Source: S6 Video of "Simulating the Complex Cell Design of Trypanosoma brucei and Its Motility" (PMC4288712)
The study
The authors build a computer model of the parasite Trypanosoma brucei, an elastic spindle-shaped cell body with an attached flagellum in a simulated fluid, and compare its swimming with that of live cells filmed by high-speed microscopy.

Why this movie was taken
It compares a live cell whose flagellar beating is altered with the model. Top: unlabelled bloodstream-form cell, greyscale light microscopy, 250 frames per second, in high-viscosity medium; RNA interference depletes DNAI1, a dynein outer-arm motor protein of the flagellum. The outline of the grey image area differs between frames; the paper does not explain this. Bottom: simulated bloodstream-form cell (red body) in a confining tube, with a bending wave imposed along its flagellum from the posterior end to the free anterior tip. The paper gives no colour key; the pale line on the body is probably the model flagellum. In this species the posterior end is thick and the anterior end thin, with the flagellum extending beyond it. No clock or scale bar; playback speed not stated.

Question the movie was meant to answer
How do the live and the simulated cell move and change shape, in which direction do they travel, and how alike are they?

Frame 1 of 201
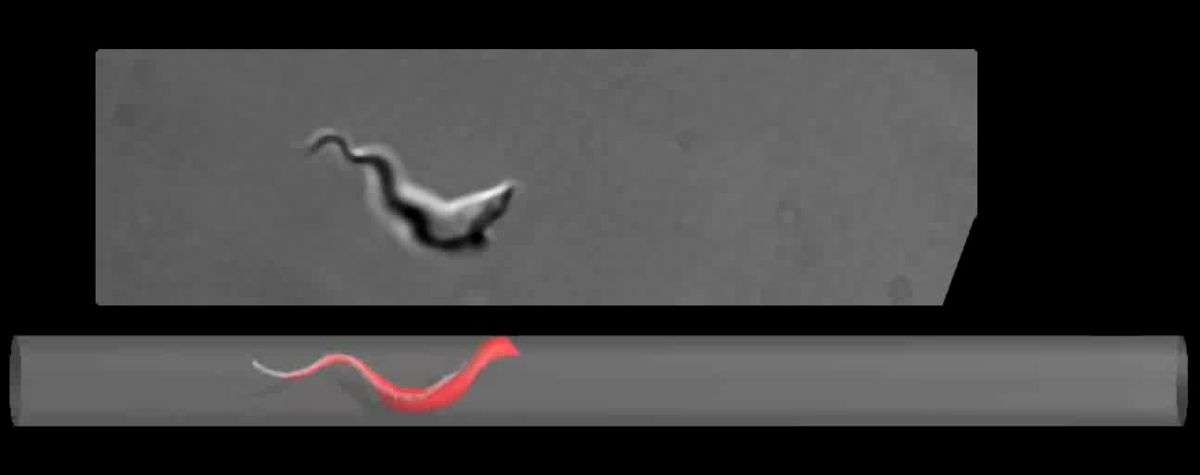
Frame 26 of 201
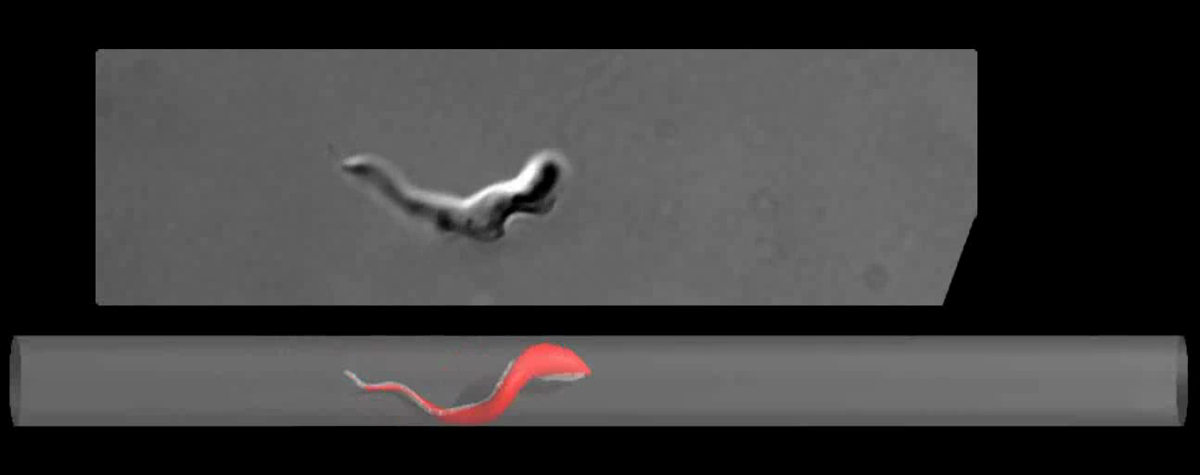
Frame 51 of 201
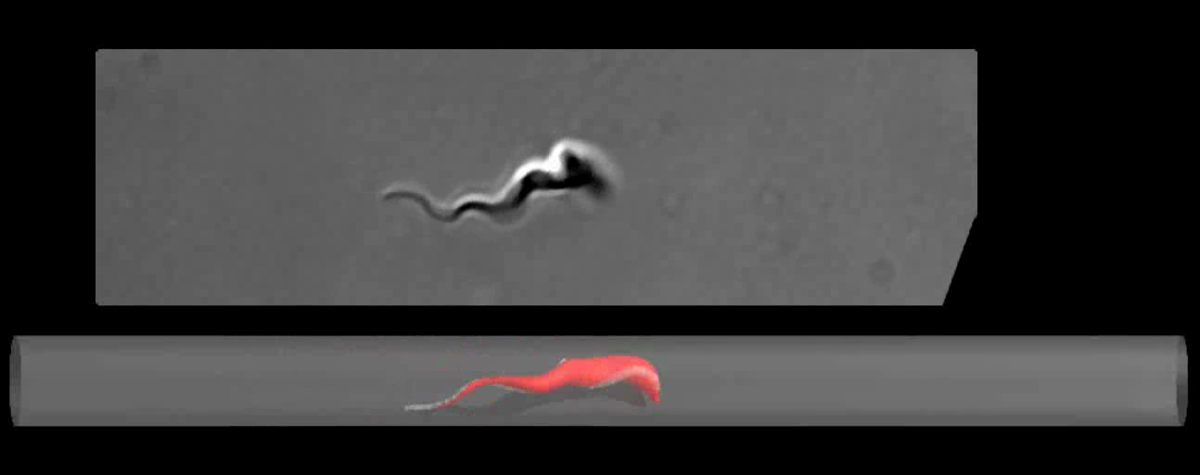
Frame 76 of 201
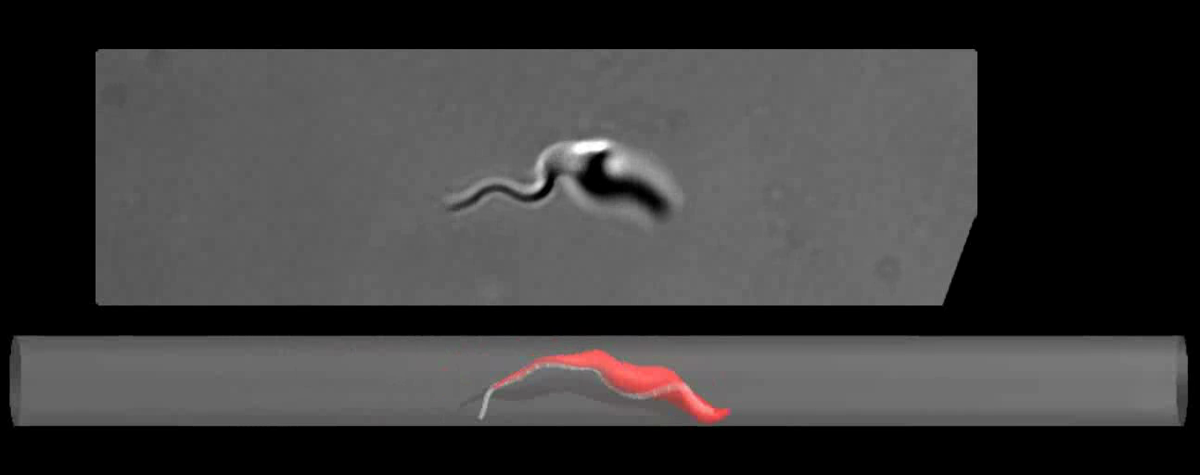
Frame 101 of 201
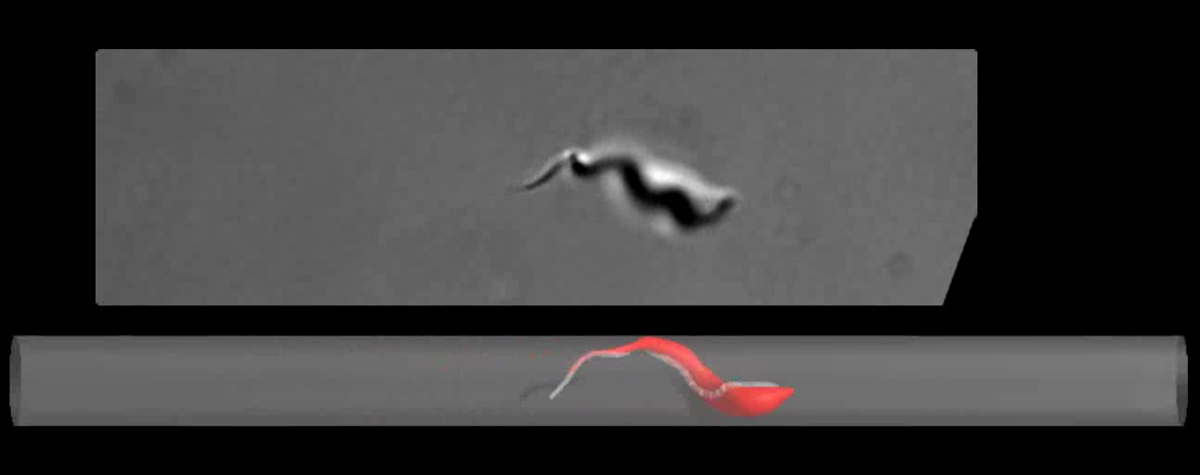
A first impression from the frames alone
Anterior undulations flatten about twice per body roll, as if the anterior beat is close to planar. Seen: the anterior undulates clearly at about 1-12, 57-80, 109-126 and 165-192. It looks nearly straight at about 29-46, again with one slight bend at about 91-101, and again at about 142-148; a shallower end returns by 200. The flat phases lie roughly 50-55 frames apart, about half of the roll period of about 106 frames given in the notes. Established geometry: a planar wave looks straight when seen edge-on, twice per turn, while a circular helical wave undulates from every side. Inference: outer-arm loss leaves a flattened, nearly planar anterior wave that the rolling body carries round. The notes treated the flattenings separately, as weak bending, defocus or bends leaving the tip. The roll period itself rests on hardly more than one repeat, and defocus contributes at 142-148.

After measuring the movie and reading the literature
Parasite's flat wave shows edge-on twice per roll
The front of one backward-swimming trypanosome looks straight about twice per body roll, as a flat wave would when turned edge-on, but an unmodified forward-swimming cell does the same and the effect was described in 2012.

The limits come first. There is one DNAI1-depleted cell, filmed for less than two rolls, and nothing here measures depth. Planarity is therefore inferred, and no cause is tested.

The observation holds. Beat-averaged bending of the anterior falls three times, at frames 40, 94 and 145, with a best period of 56 frames (R2 0.76). The times hold for averaging windows up to 18 frames; a longer one shifts the middle minimum. The bow of the whole body, measured separately, turns over every 115 frames or so (R2 0.92). The front thus flattens about twice per roll.

Is the beat weaker, or turned away from view? In the first two flat phases it is turned. A bend runs to the tip as an end-on knot in frames 86-98, and knots move base-to-tip at 5.0-6.5 px/frame in four of five windows. The fifth, frames 140-153, is defocused and its fit came out ambiguous or reversed, so the third flattening is not explained by this test.

The link to outer-arm loss fails its control. The one unmodified forward swimmer that I measured, in S4, has minima at 43 and 102, the same 56-frame period (R2 0.81), a 116-frame roll (R2 0.97) and the same end-on knot. Fig 2C prints such a frame without comment. S3 shows straight-looking spells, by eye only.

The simulations gave a mixed answer. The S6 model has a weak 56-frame rhythm (R2 0.44-0.54, swing about 15-22 degrees) with a 108-frame bow. The S4 model has no clean twofold rhythm. They lend little support as positive controls, and I lowered my probability for that.

The geometry is known. Heddergott and colleagues (PMC3499580) described in 2012 a planar beat on a rotating body, with visible amplitude highest in the image plane and lowest a quarter turn later. A 2025 model paper agrees for the anterior end; another paper calls the beat non-planar.

What is left as new is narrow: one backward-swimming knockdown cell appears to keep this flattened, body-carried wave at about eight beats per roll, near the published figure for forward swimmers. I did not find this stated in the passages I searched. The observation is confirmed, a flattened wave is likely, and the idea that outer-arm loss flattens it is not supported. Three-dimensional tracking of several knockdown and control cells would settle it.

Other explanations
Beat really weakens twice per roll (about 8%): against, knots keep travelling at 5-6.5 px/frame in the first two phases; not excluded for the third. 
Defocus hiding bends (about 5% as sole cause): it affects 142-153, but 29-45 and 86-98 are sharp and flat, and bends are visible in defocused frames 153-157. 
Strong near-circular helix (about 4%): against, it would give no twofold modulation. An elliptical helix, ratio above roughly 2-4, is not excluded and grades into the favoured reading. 
Tracing or crop artefact (about 3%): two unaveraged measures show the three dips, as does the eye; the crop moves only at about 113-118. 
Specific to DNAI1 loss (about 4%): contradicted by 1 of 1 unmodified cell measured.

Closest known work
Nearest, PMC3499580 (Heddergott 2012; opened by passages): planar beat of the free flagellum on a rotating body, 8+-2 beats per turn; a video legend says visible amplitude is highest when the wave lies in the xy-plane and lowest after 90 degrees. Same effect and reading; differs in being directionally swimming cells without knockdown. It also says DNAI1 knockdown reverses swimming. Left as new: only that 1 DNAI1-RNAi backward swimmer shows it too. 
PMC12136433 (2025 model; opened): experiments indicate planar anterior beating; amplitude measured in 'optimal horizontal planar view'. Forward swimmers. 
PMC6737910 (2019; opened): 3D imaging; forward T. brucei rotates, incompatible with bihelical motion; Leishmania beat planes rotate. 
PMC12637542 (opened): Leishmania outer arms needed for tip-to-base beats; both beats approximately planar; 2D. 
PMC9536576 (opened): calls the beat of trapped and free cells non-planar, in tension with this reading. 
PMC4752354 opened, search words gave no match.

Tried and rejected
Early traces failed and were dropped. Whole-image pose autocorrelation gave no roll period. First S4 bow was unreliable (127 frames, R2 0.62, jump near 102); a redone version gave 116 frames. 
Simulated cells as a positive control: S4 model, trace good by eye, showed no clean twofold rhythm (best 92 frames, R2 0.45; 0.37 at 44, 0.25 at 56; its bow fitted 72 frames). S6 model: two traces used a crop that cut the tube and are invalid, two runs failed; the valid trace gave best period 56 frames but only R2 0.44-0.54 and a shallow swing, about 15-22 deg, with bow 108 frames. So the model flattens weakly, less deeply than the live cell.

